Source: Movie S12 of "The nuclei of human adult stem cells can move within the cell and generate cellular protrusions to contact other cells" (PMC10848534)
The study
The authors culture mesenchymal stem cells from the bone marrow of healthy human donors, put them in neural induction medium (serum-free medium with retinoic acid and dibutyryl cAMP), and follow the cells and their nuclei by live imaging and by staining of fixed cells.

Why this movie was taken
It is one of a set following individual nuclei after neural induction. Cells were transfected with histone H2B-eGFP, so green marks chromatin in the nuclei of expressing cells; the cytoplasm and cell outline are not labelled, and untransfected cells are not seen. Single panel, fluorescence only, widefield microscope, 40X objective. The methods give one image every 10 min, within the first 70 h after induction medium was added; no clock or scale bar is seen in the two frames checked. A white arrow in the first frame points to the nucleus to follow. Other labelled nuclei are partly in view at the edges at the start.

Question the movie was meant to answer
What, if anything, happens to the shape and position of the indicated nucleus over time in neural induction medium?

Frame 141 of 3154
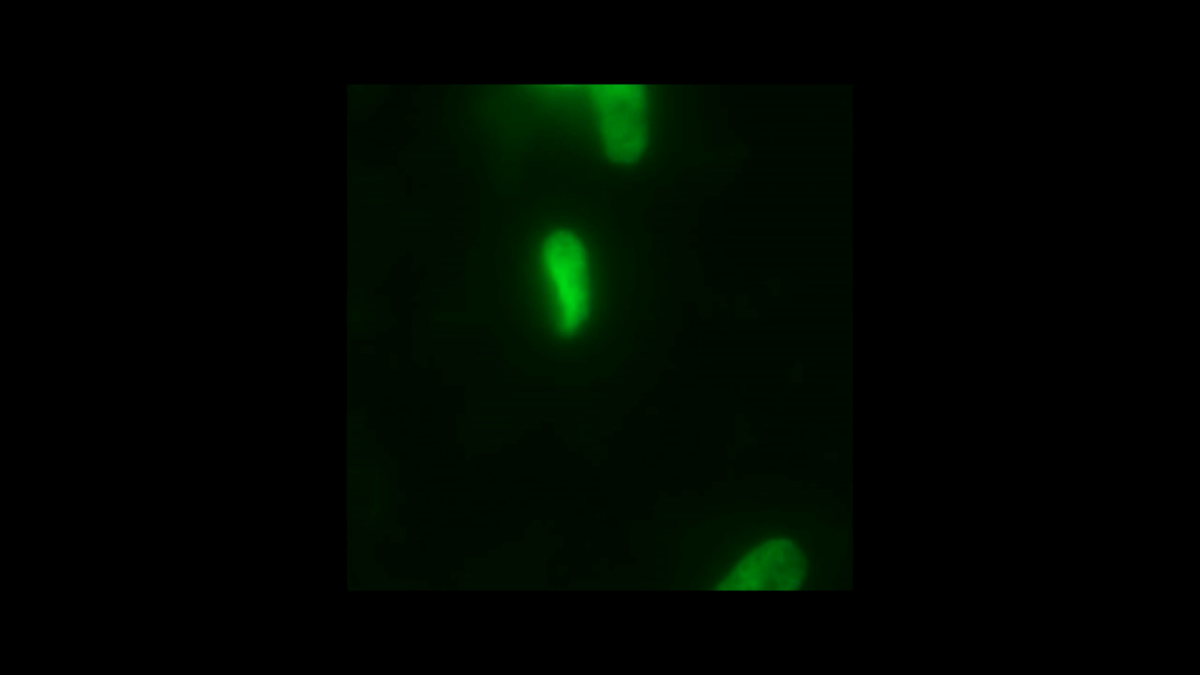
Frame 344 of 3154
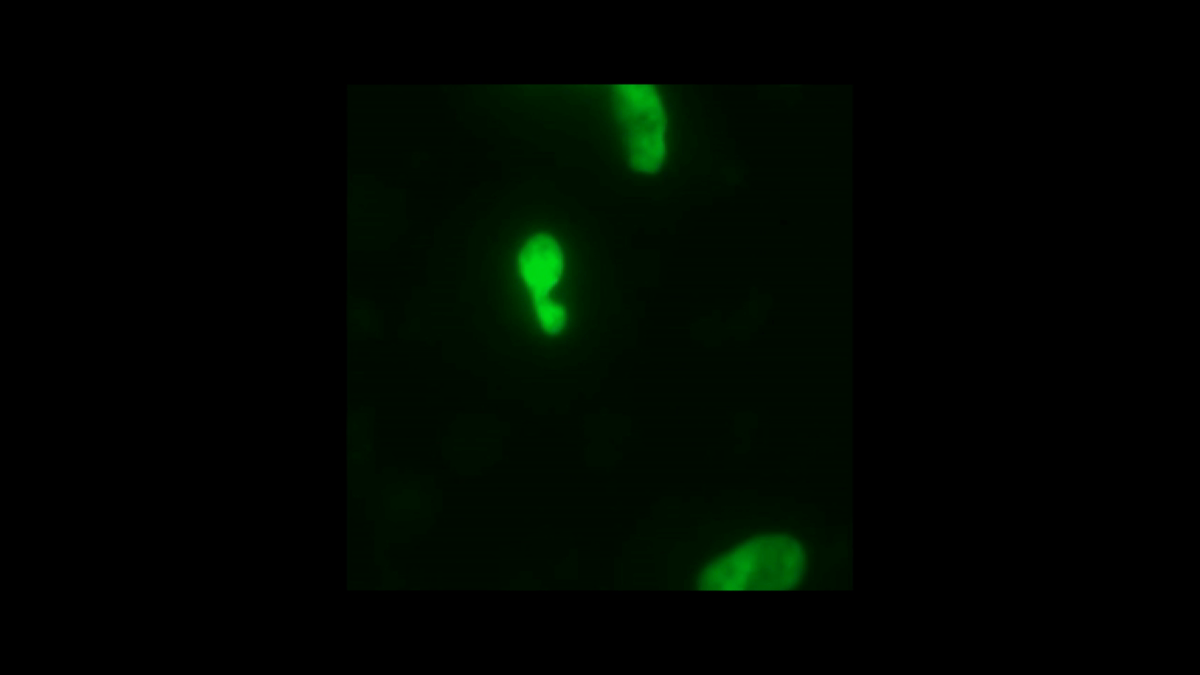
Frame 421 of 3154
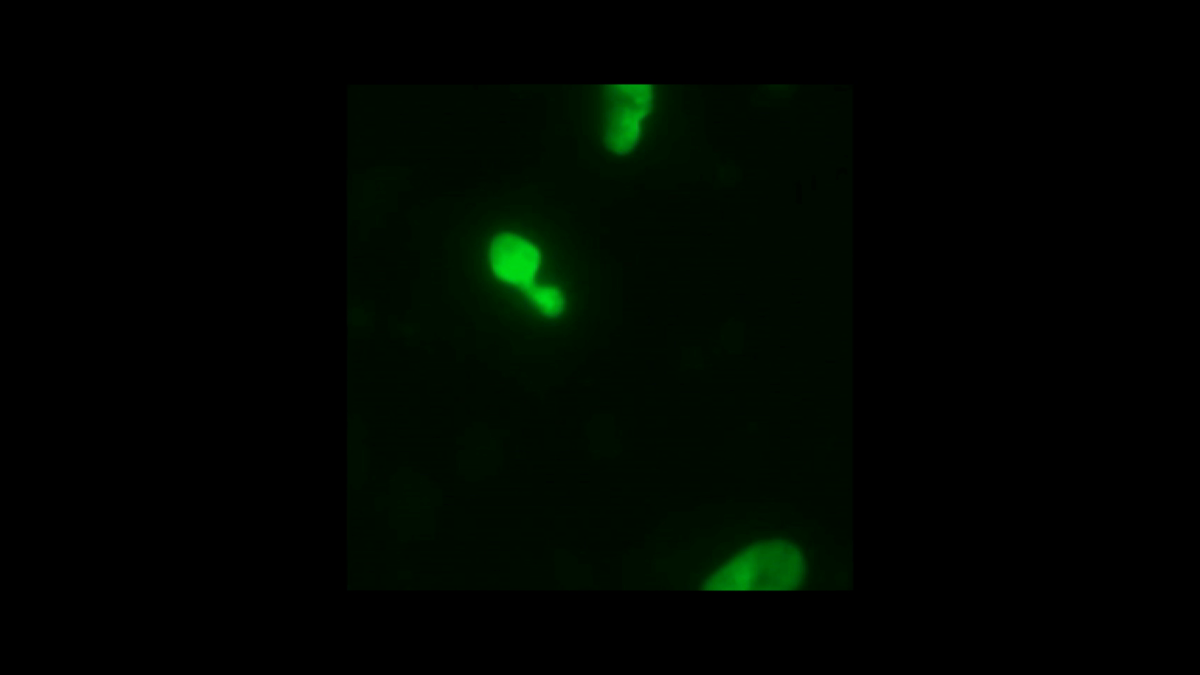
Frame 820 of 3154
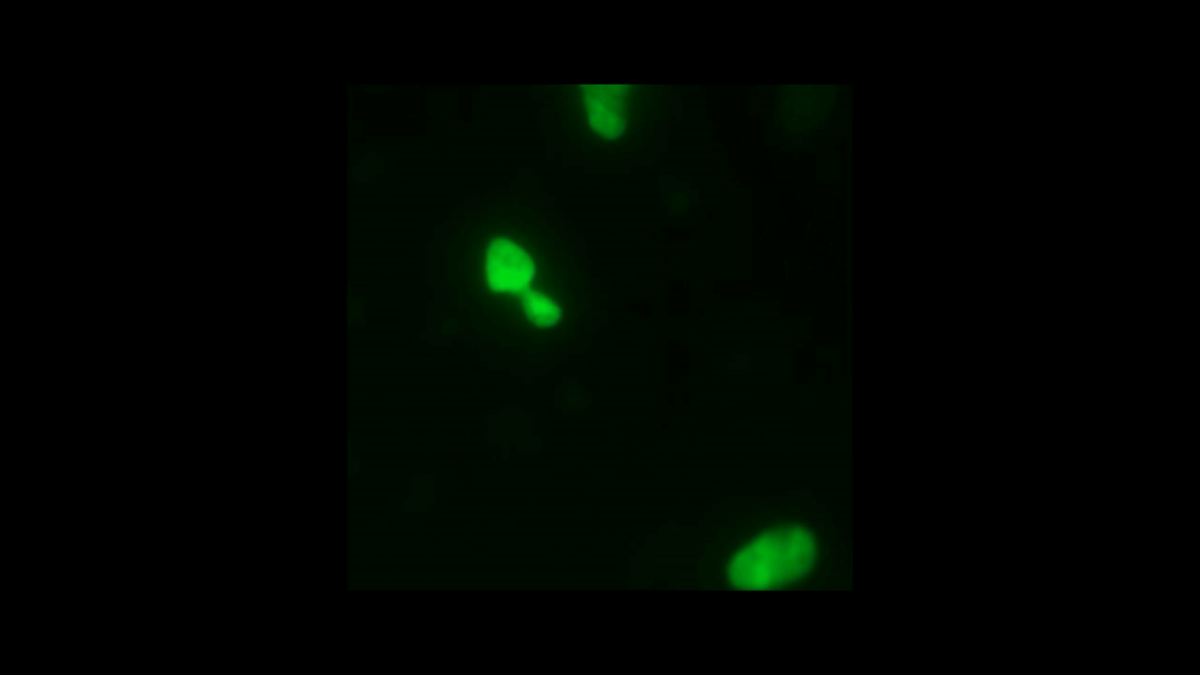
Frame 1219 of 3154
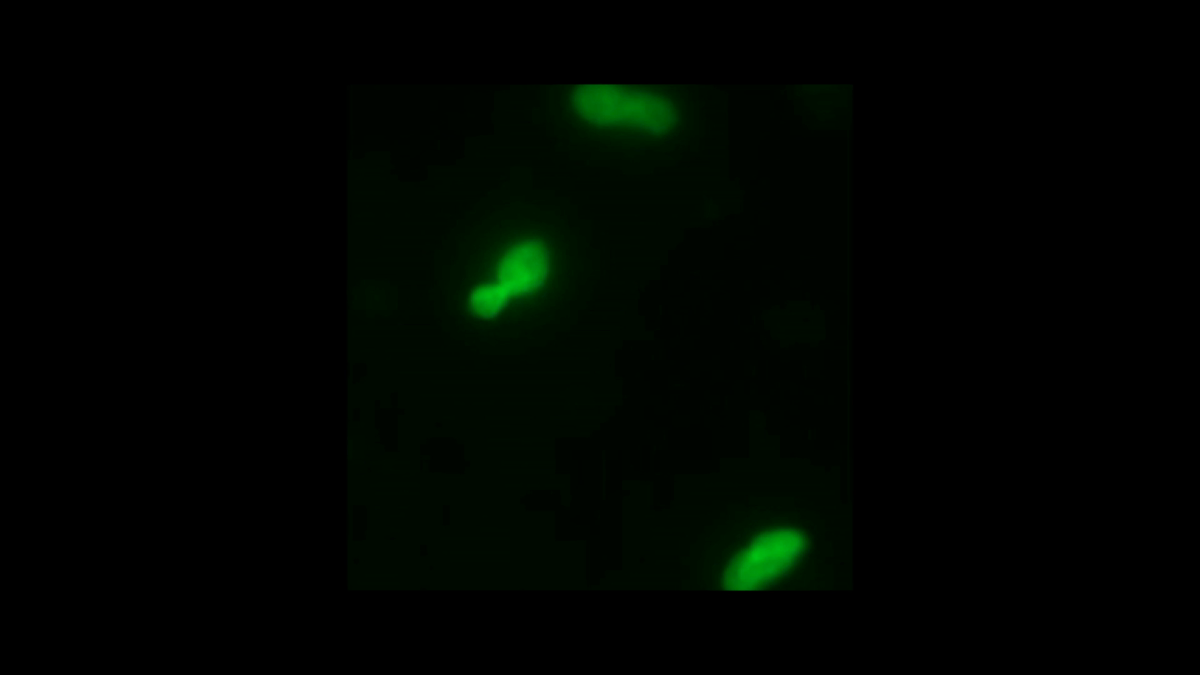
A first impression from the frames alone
An interphase nucleus becomes lobed without mitosis and stays lobed, without splitting or smoothing out, for most of about 70 h. Seen: the tapered rod (frames 141, 181) notches on one flank (271), becomes two unequal lobes joined by a chromatin-filled neck (344), and stays lobed or hooked to the end. No mitotic condensation, fragmentation or separation is visible. Established: nuclei of spread stromal cells are usually smooth ovals held in shape by actin, lamina and chromatin. Inference: a local indentation or a slackened envelope created a crease that then became stable. The long joined state argues that multilobed nuclei here are neither a stage of division nor a brief squeeze.

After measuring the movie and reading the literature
A stem-cell nucleus turns lobed without dividing
In one human bone-marrow stem cell given nerve-inducing medium, the smooth oval nucleus shrinks in outline, pinches into a large and a small joined lobe within about six to eight hours, and later becomes tailed, with no division seen over about 70 hours, which the authors themselves report.

What is missing comes first. Nothing here tests the cause: the movie has no cell outline, depth, lamina label, cell-cycle marker or perturbation. What can be judged is the shape of one marked nucleus.

That shape change is real. A stem cell spread on a dish has a smooth, flat, oval nucleus. Here the outline shrinks by 40%, a bright ridge appears, and a one-sided notch deepens into a neck by about 6-8 h (time base). The neck is found in 76 of 76 sampled frames from 12 to 22 h. After lobing starts, the outline is concave (solidity below 0.93) in 299 of 321 sampled frames until a neighbour merges with it at 49 h. The bridge holds chromatin throughout, and no mitotic figure or separation was seen in the frames viewed. Two qualifications: the neck widens to 29 px at about 24-26 h, most simply because one lobe swings over the other, and after about 33-35 h the small lobe thins to a tail. The last 21 h rest on the eye.

Elsewhere, two independent nuclei are bilobed (S13/S14 as one, and S6), while the S9 nucleus is tailed. The S14 nucleus goes from 1 of 196 to 208 of 215 concave frames on lobing; the single uninduced nucleus shows 0 of 366, for only 20 h. These are selected examples, not a rate.

For this nucleus, division is unlikely. A brief squeeze is unlikely too, but a lasting squeeze or bend is not excluded. My preferred inference, about even odds, is that loss of cell spreading lets the nucleus shorten and fold, and the rounded cell body bends it. Against this, rounding left the S13 nucleus an unlobed cap for many hours, and the S6 nucleus crosses its cell rather than following the edge. In S13 the neck sometimes lies at the base of a bulge, yet the nucleus is also bilobed in a round outline. Stress remains a serious rival: both other trackable nuclei in this field become compact and bright, and one disappears.

It is not new. The source paper names this movie as lobed-nucleus formation, prints this nucleus in Fig. S4A, shows another staying lobed for almost 33 h in Fig. S3C, and confirms dumbbells in three dimensions in Fig. 2. The same cell system gave lobed nuclei joined by bridges, without proliferation or fusion, in 2022 (PMC9712539). HL-60 cells lobulate under retinoic acid and need microtubules for it (PMC516025). What is left is a measured timeline for one nucleus.

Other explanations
1. Mitosis or failed cytokinesis: 0.03. Against: gradual neck, unequal lobes, no plate seen, no abrupt area change. Missing test: a cell-cycle marker.
2. Two overlapping nuclei: 0.03. Against: continuous change from one oval and a bridge never below 0.68 of lobe brightness. The object joining after frame 2200 is a separate nucleus.
3. Edge-on disc, no true lobe: 0.04. The rod may be partly tilt, but the neck recurs at axis angles near -49 and -128 deg; fixed nuclei in Fig. 2B are true 3D dumbbells. Missing test: z-stack of this nucleus.
4. Sustained constriction at the base of a protrusion: 0.2. For: S13 frames 2041-2161, actin-poor protrusions in Fig. 3B. Against: S13 frames 1741-1801, bilobed within a round outline. Untestable in S12.
5. Stress, light damage or early death: 0.2 (raised). For: in the same S12 field the 2 other trackable nuclei shrink to bright compact bodies, the bottom one at frame 1441 and gone by 1621, the top one by 1711; serum-free medium. Against: marked nucleus keeps its shape for tens of hours without fragmenting. The control has 1 nucleus for 20 h and no matched light dose is known.
6. Retinoic-acid lobulation through microtubules, as in HL-60: 0.08. No perturbation here; faster than the days reported there.

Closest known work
Nearest: PMC10848534 (source, opened): same movie and conclusion; left over are only shape numbers for one nucleus.
PMC9712539 (opened): same cell system, 2022; finger-shaped nuclei become lobed nuclei 'connected by nucleoplasmic bridges', without proliferation or fusion. Essentially the same phenomenon, earlier.
PMC516025 (opened): retinoic acid lobulates HL-60 nuclei; nocodazole prevents it, cytochalasin D does not. Different, lamin-poor cell; mechanism tested.
PMC6563141 (search opening only): MSC nuclei deformed by imposed confinement.
PMC10165398 (search opening only): interphase cell rounding; opening does not treat nuclear lobing.

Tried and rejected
First tracker locked on to background; replaced. Isolated neck values near 45 px come from splitting the large lobe; medians used. First control segmentation put 3.7% of frames below 0.93 because bright foci set the threshold in early frames; a low-threshold mask gives 0 of 366, minimum 0.946, but starts at frame 33, as frame 1 is too dim. S14 tracking starts only at frame 385. Shape metric after frame 2200 dropped because the neighbour merges. A claim that the neck is constant through the swing was dropped (29 px at 1041-1170). Integrated green rejected as DNA measure.

